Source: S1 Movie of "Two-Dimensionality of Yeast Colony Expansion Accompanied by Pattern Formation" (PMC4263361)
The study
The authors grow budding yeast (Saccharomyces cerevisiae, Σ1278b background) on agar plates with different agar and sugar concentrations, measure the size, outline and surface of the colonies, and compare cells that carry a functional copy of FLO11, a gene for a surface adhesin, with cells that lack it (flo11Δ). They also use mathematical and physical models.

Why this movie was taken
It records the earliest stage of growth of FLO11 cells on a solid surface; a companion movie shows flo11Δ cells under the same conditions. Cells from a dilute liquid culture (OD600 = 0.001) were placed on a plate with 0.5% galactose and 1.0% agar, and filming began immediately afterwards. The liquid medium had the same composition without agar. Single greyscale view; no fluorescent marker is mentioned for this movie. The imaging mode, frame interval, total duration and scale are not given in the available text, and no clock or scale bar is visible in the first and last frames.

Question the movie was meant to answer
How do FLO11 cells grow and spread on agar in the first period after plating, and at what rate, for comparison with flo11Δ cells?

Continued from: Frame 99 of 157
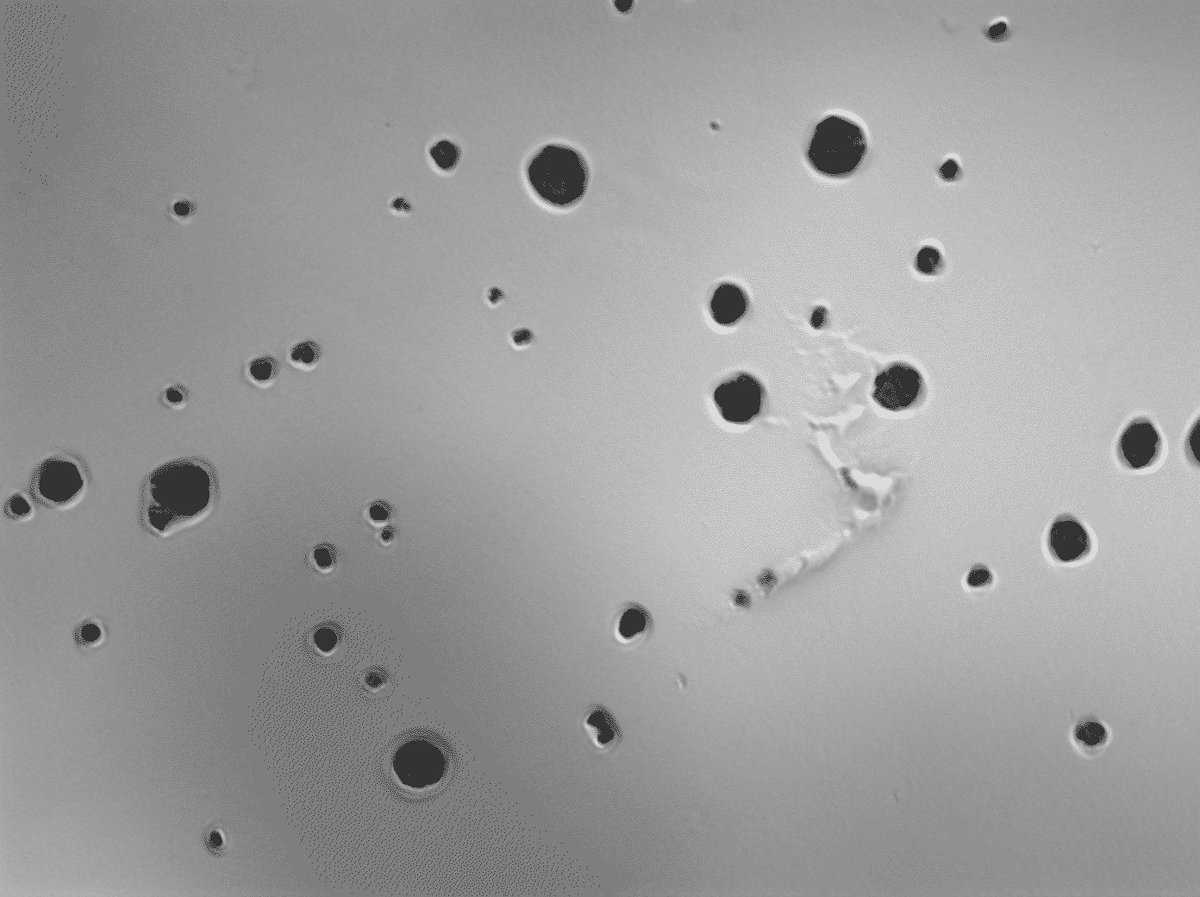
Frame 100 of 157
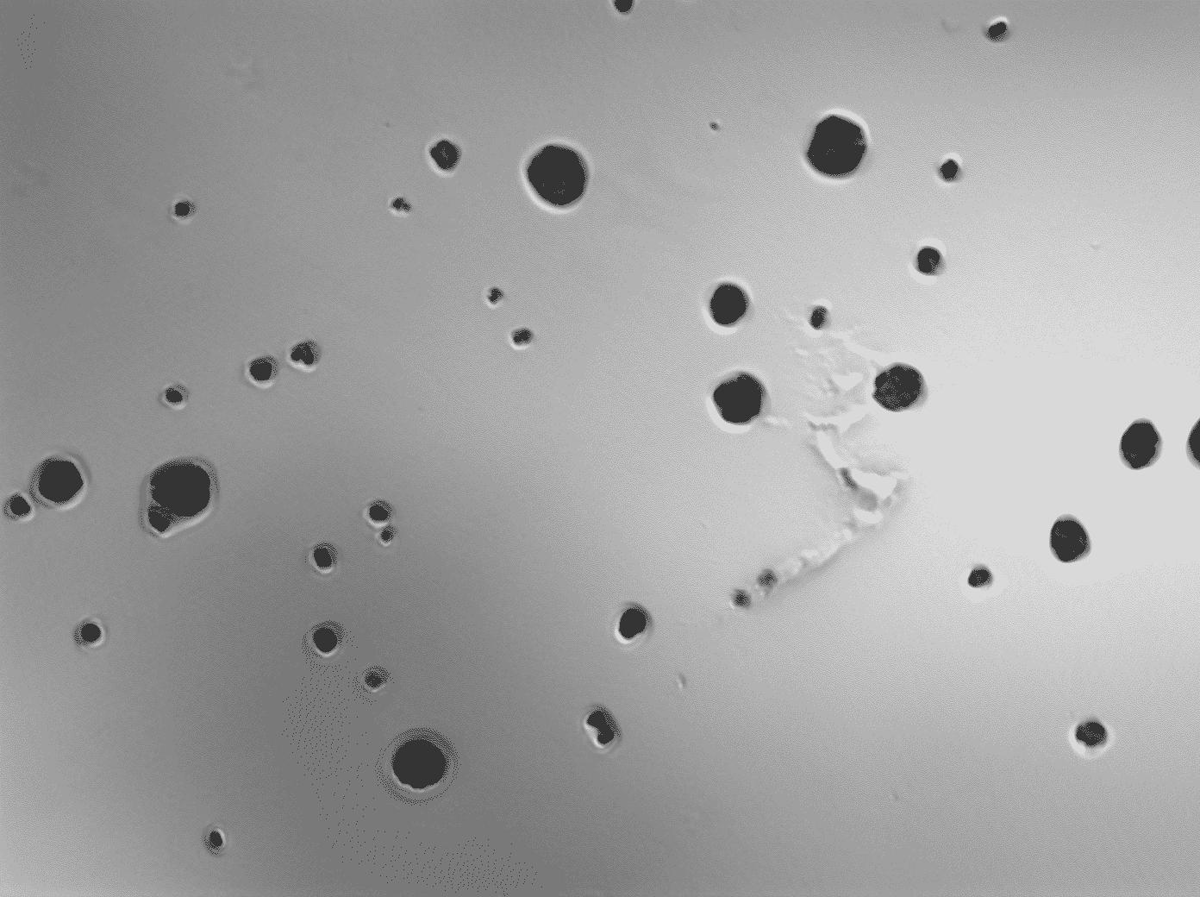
The yeast show no resolvable growth over this single step, as expected: at the earlier pace a group should widen by less than 2 percent. Division on galactose probably continues, with daughters staying beside their mothers, since every group holds its place, no new body appears on the open agar and no cells visibly leave.

The groups on the far right abruptly lose their pale haloes, but the background there brightens to clipping at the same moment, so this does not show their water film drying or their cells spreading into it. Their dark bodies keep nearly the same size, and the far-right group still has its small side notch, so daughters have not filled it.

The elongated clump remains in contact with its lower satellite, and the kidney-shaped pair keeps its indentation; neither junction has rounded off. The yeast clusters at the scar's end hold their places in the groove.

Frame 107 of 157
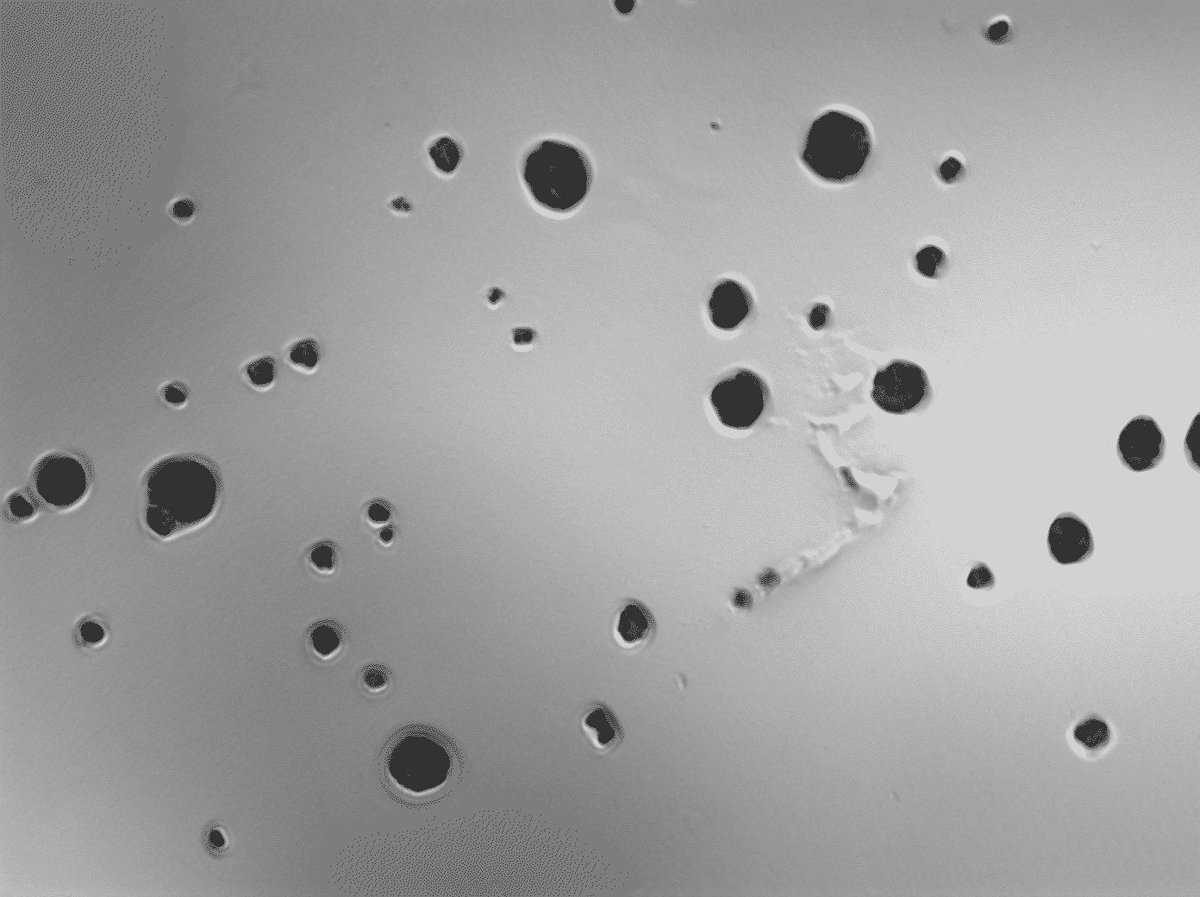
The yeast keep dividing in place at close to the earlier pace. Over seven frames, which should add about 13 percent to a group's width, the two largest upper groups, the lowest group and the large group near the far left each widen by roughly that much. Galactose therefore still does not seem to limit them, even in the largest groups, where crowding would probably show first. The small founders together gain a similar fraction, about a quarter more area, while the speck above the middle still shows no growth.

Expansion is also narrowing the space between neighbours: the large far-left group and its small companion nearly touch, their haloes now meeting, while their centres stay put. Pushing by daughters at both rims explains this better than the groups being drawn together. The elongated clump thickens along its border with the lower satellite, yet a notch persists, and the kidney-shaped pair keeps its indentation, so daughters fill these junctions slowly. No cells visibly leave.

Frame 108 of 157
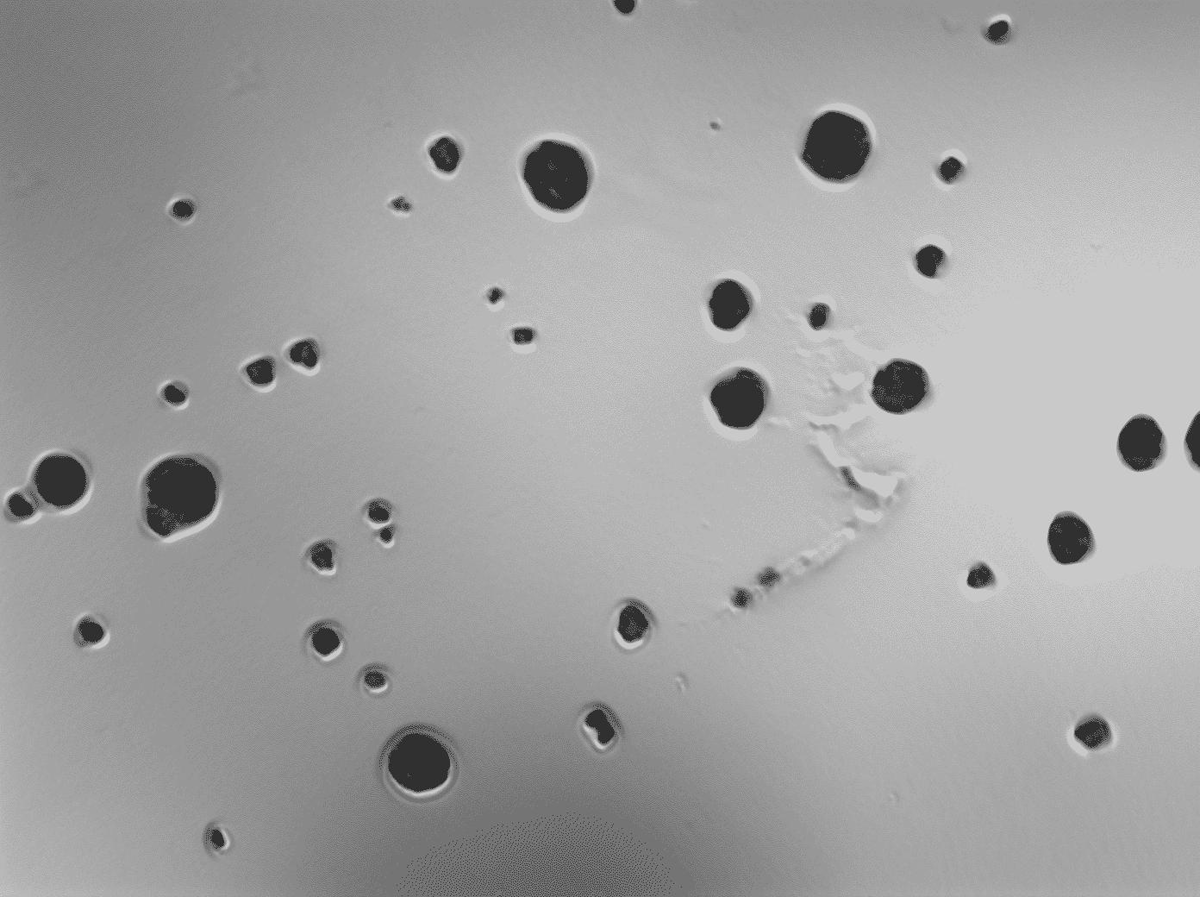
The yeast show no resolvable growth over this single step, which fits steady division on galactose, since the earlier pace predicts less than 2 percent more width. Every group holds its place, no new body appears on the open agar and no cells visibly leave, so daughters still seem to accumulate beside their mothers.

The border between the elongated clump and its lower satellite looks softer and their shared outline smoother, as expected if daughters were filling the notch. However, haloes and shading shift around all the neighbouring groups at once, so a focus or lighting change explains this at least as well, and complete merging is not shown. The same shift reveals a cleft in one of the two adjacent small groups nearby; this could mark two lobes of cells, but it is not evidence of a new bud.

The large far-left group and its small companion share a halo, yet their dark bodies remain separate, so their cells have not clearly met.

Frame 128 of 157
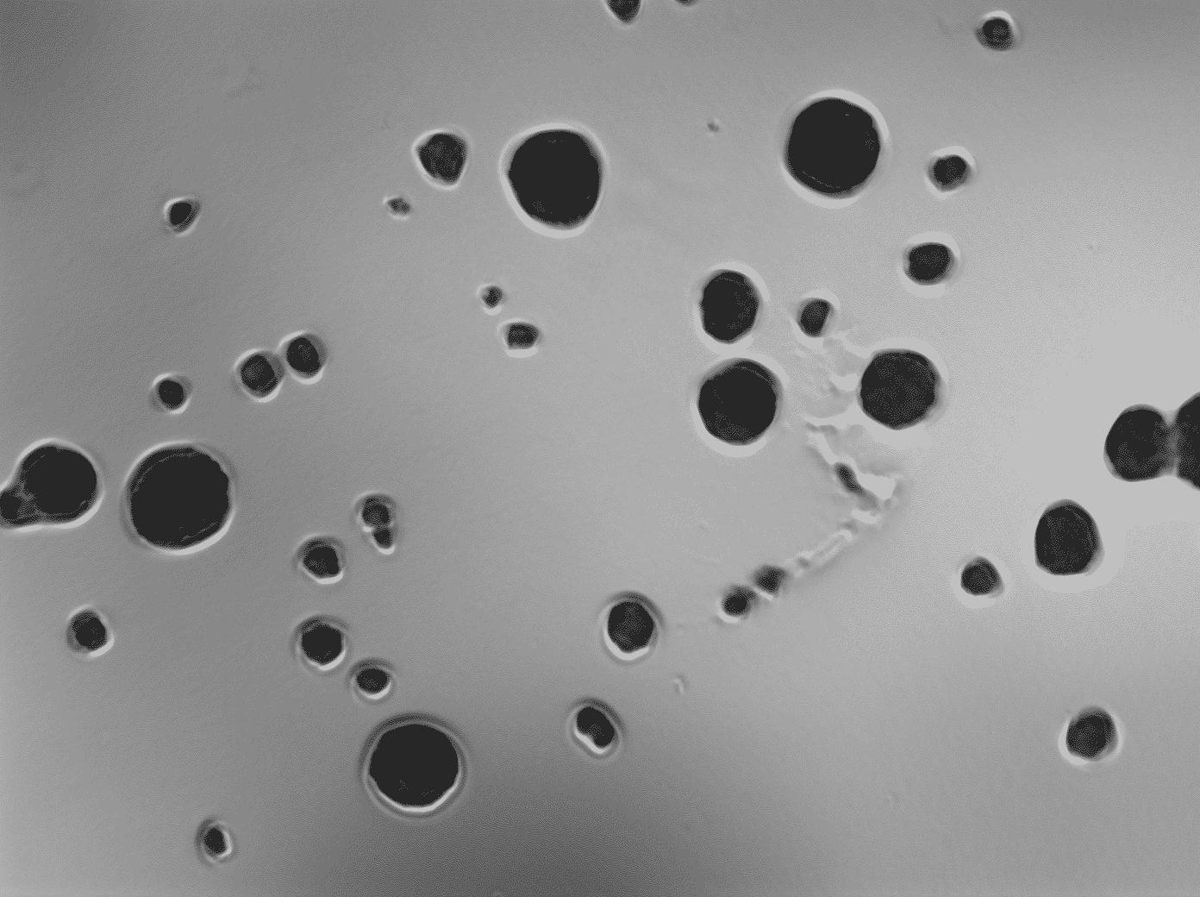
The yeast keep doubling at about the earlier pace, and expansion is now turning neighbours into shared colonies. Most larger groups widen gradually by about 1.4 times over twenty frames, roughly one doubling of area, so galactose still does not appear to limit them. Any piling-up of cells would make this an underestimate.

The elongated clump and its lower satellite lose their notch midway and become one nearly round colony, so daughters, perhaps with help from surface tension, have filled the junction. The large far-left group and its companion now form a keyhole shape. The far-right pair closes its gap to a grey bridge, which could be a thin cell layer or just water film. The kidney-shaped pair still keeps its indentation.

The yeast clusters at the scar's end keep enlarging, and a further dark body in the bend of the scar now grows clearly too, lengthening along the groove, so more cells were probably lodged there. One small group beyond the upper-left colony's companion widens by only about a tenth, so its growth lags far behind its neighbours', and the speck above the middle still does not grow. No cells visibly leave, and Flo11's contribution to this cohesion remains untested.

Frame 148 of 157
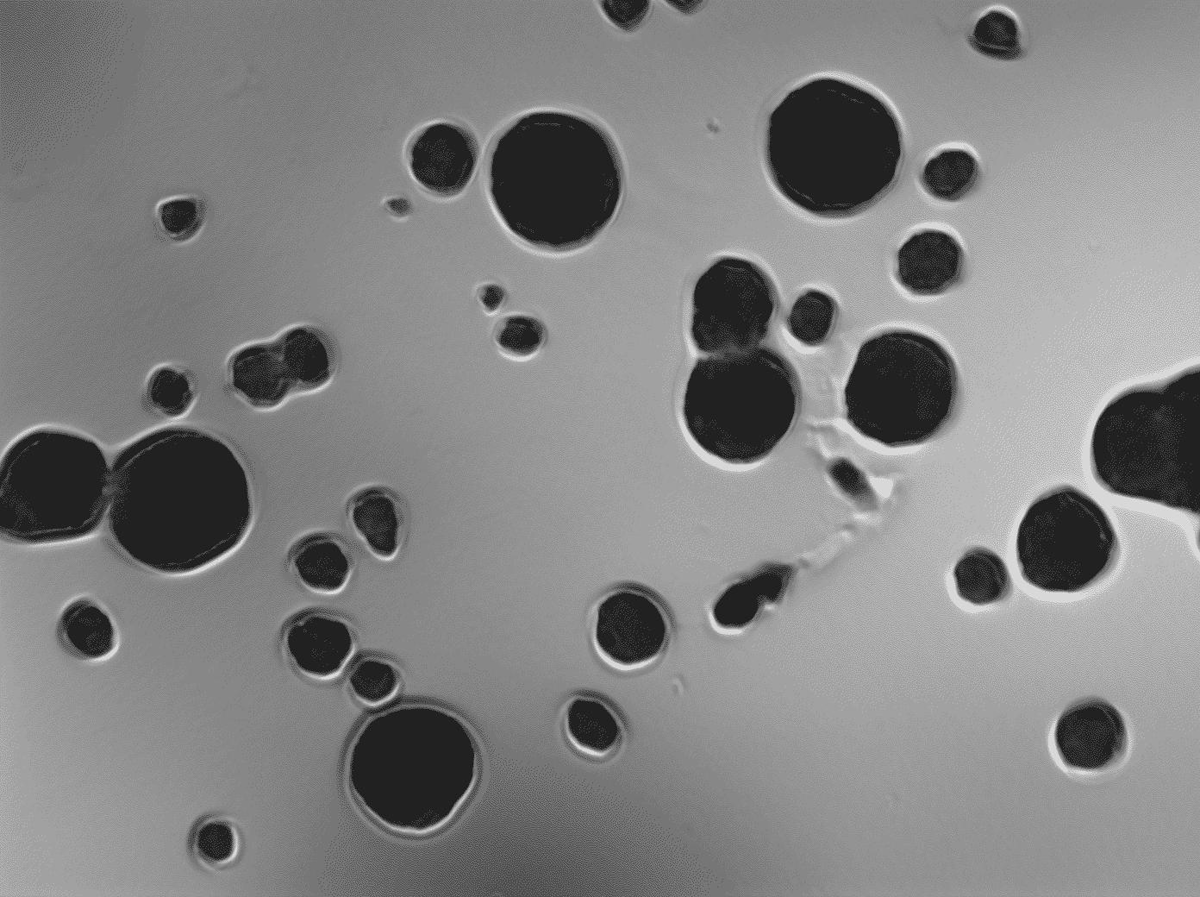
The yeast keep doubling at about the earlier pace, and colony fusion is now widespread. The largest groups widen gradually by about 1.4 times again, so galactose still does not appear to limit them. Such proportional widening suggests that cells throughout each colony divide and push outward, since growth at the rim alone would give a constant increment.

Neighbours meet while their centres stay put, so expansion explains contact better than attraction. The far-right pair's grey bridge steadily darkens into colony, which suggests it was a thin cell layer that thickened. Similar grey bridges join the paired small groups first, then the two groups left of the scar, and last the former keyhole group and its large neighbour; water film may contribute to these.

The kidney-shaped pair loses its indentation and becomes oval, so daughters have finally filled it. The yeast at the scar's end merge into an elongated body, and those in its bend thicken into another, both probably shaped by the groove. The slow small group beyond the upper-left colony's companion has nearly stopped widening, though its neighbours double, so its cells may be arrested or dying. The speck above the middle remains unchanged. No cells visibly leave, and Flo11's role remains untested.

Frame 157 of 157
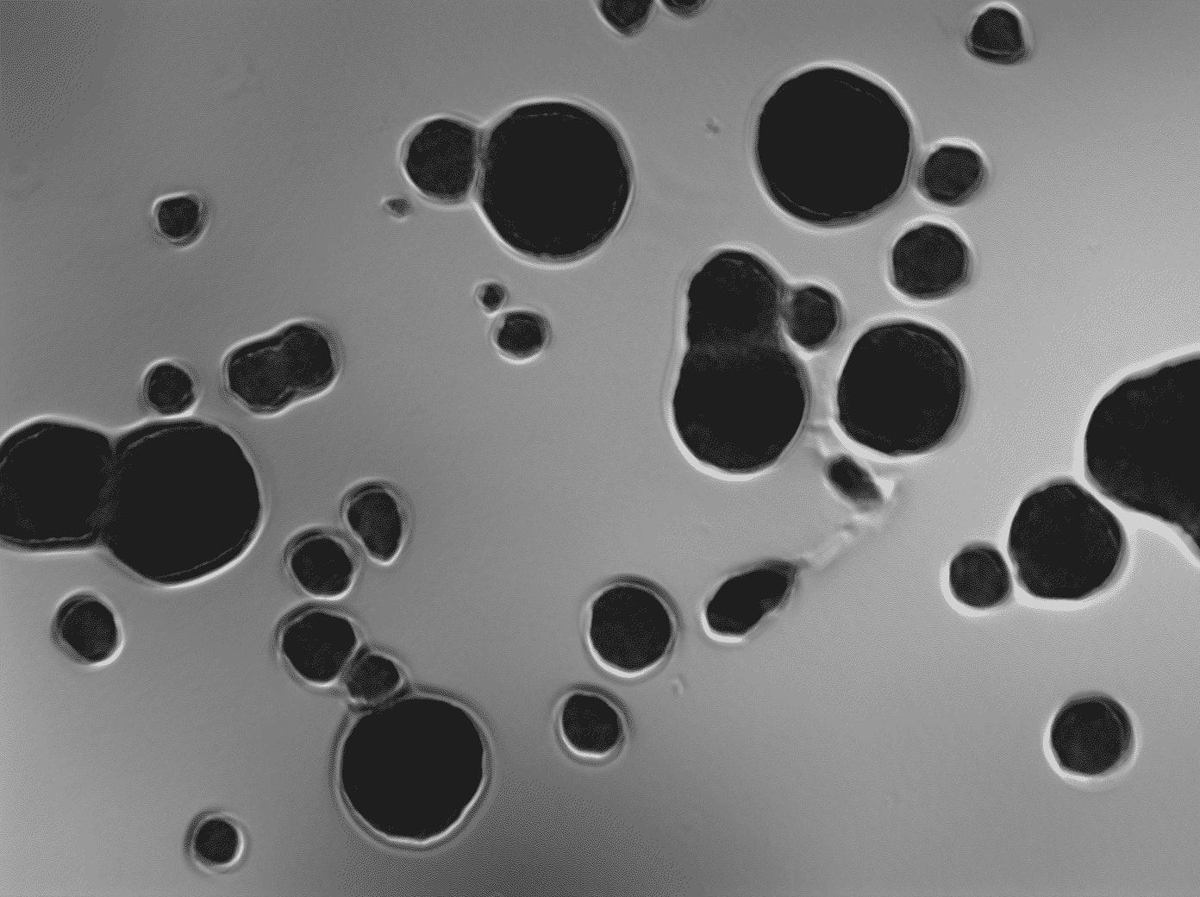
The yeast are still dividing throughout most colonies, and the film ends with no clear sign of galactose limitation. Over nine frames, large groups widen by about 14 to 15 percent and several small ones by a similar or slightly larger fraction. The earlier pace predicts about 17 percent, so any slowing in the biggest colonies is slight. Those colonies are opaque while small groups stay a little more translucent, probably because cells are stacking up, so width would underestimate cell number.

Expansion keeps joining neighbours. The large upper-left colony meets its small companion across a grey seam, another small group joins the pair left of the scar, and the lowest large colony reaches a small group wedged between it and the next one. The far-left seam and the one in the pair left of the scar broaden and darken, as expected if daughters fill them, though a water film may contribute. The yeast at the scar's end thicken into a smooth body, blunt at one end and tapering along the groove, and those in its bend stay elongated too, consistent with confinement.

The slow small group does not widen at all, so its cells seem to have stopped while their neighbours grow. No cells visibly leave. Only flo11Δ cells can show whether Flo11 affects this rate or cohesion.

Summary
Budding yeast cannot crawl, so these colonies spread by dividing and pushing neighbours outward, probably fuelled mainly by galactose. Between frames 1 and 8 the founders, single cells and apparent multicellular clumps, drifted in the plating liquid and then settled. Growth shows almost at once: summed area creeps up from about frame 8, with no clear lag, and is plain by frame 34. After that, colony area doubled about every 17–21 frames: the largest upper-right colony widened five- to sixfold from frame 59 to frame 157, about five doublings. Proportional widening suggests division throughout each colony, not only at its rim. Ragged clumps filled in and rounded (frames 54–107). Clumps absorbed close satellites from frame 54, and larger neighbours met after about frame 120. By frame 128 the elongated clump and its satellite formed one nearly round colony, and by frame 148 fusion was widespread. At frame 157 the largest colonies were opaque, probably several cells thick. No cells visibly left a colony. Galactose did not obviously become limiting.

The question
FLO11 cells grow as compact colonies that stay where they settle, and they spread by expansion and fusion (frames 34, 59, 88, 100 and 157). Most double in area every 17–19 frames up to frame 100 and every 19–21 frames after it. The slight slowing affects small and large colonies, and could reflect stacking, which area misses, or early nutrient limitation. In the flo11Δ companion movie, founders of similar size also form compact colonies that fuse with seams, and most double every 17–20 frames up to frame 100 and about every 17–22 afterwards. If both films used the same frame interval, Flo11 makes no detectable difference to early growth rate, and it is not needed for this compactness or for founder clumps. Incomplete mother-daughter separation, which Amn1 promotes in another strain [PMC6181423], could explain the clumps. This is one field per strain, an absolute rate needs the frame interval and scale, and differences in height or adhesion would be invisible.

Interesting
1. Founders grow unequally. Two neighbouring small groups in the upper centre are similar at frame 59, yet one is about twice as wide as the other at frame 157. Another small group, near the upper-left colony, slows after about frame 100 and barely widens from frame 128, while its neighbours double; a separate speck never grows. The flo11Δ film also has a few slow colonies and an inert speck, so this does not depend on Flo11. Age, damage or mutation could explain it; differences in galactose induction seem less likely in pre-grown cells. I am confident of the difference, not its cause. A viability dye, a GAL reporter and single-cell tracking would test it.

2. Fused groups lose their necks slowly. The elongated clump and its satellite become nearly round about 30 frames after touching, and the kidney-shaped pair takes about 50. Groups that meet after frame 130, small or large, mostly still have necks at frame 157. Time since contact and the size mismatch of the partners may therefore matter more than colony size. I am moderately sure of the pattern. Longer filming and varied surface wetness would test whether surface tension or cell filling does the rounding.

3. Two sets of yeast in the gel scar, at its end and in its bend, form bodies elongated along the groove (frames 100 to 157), suggesting that gel relief or trapped water guides expansion. I am fairly sure of the shape but unsure of the mechanism. Moulded grooves and varied agar stiffness would test this.

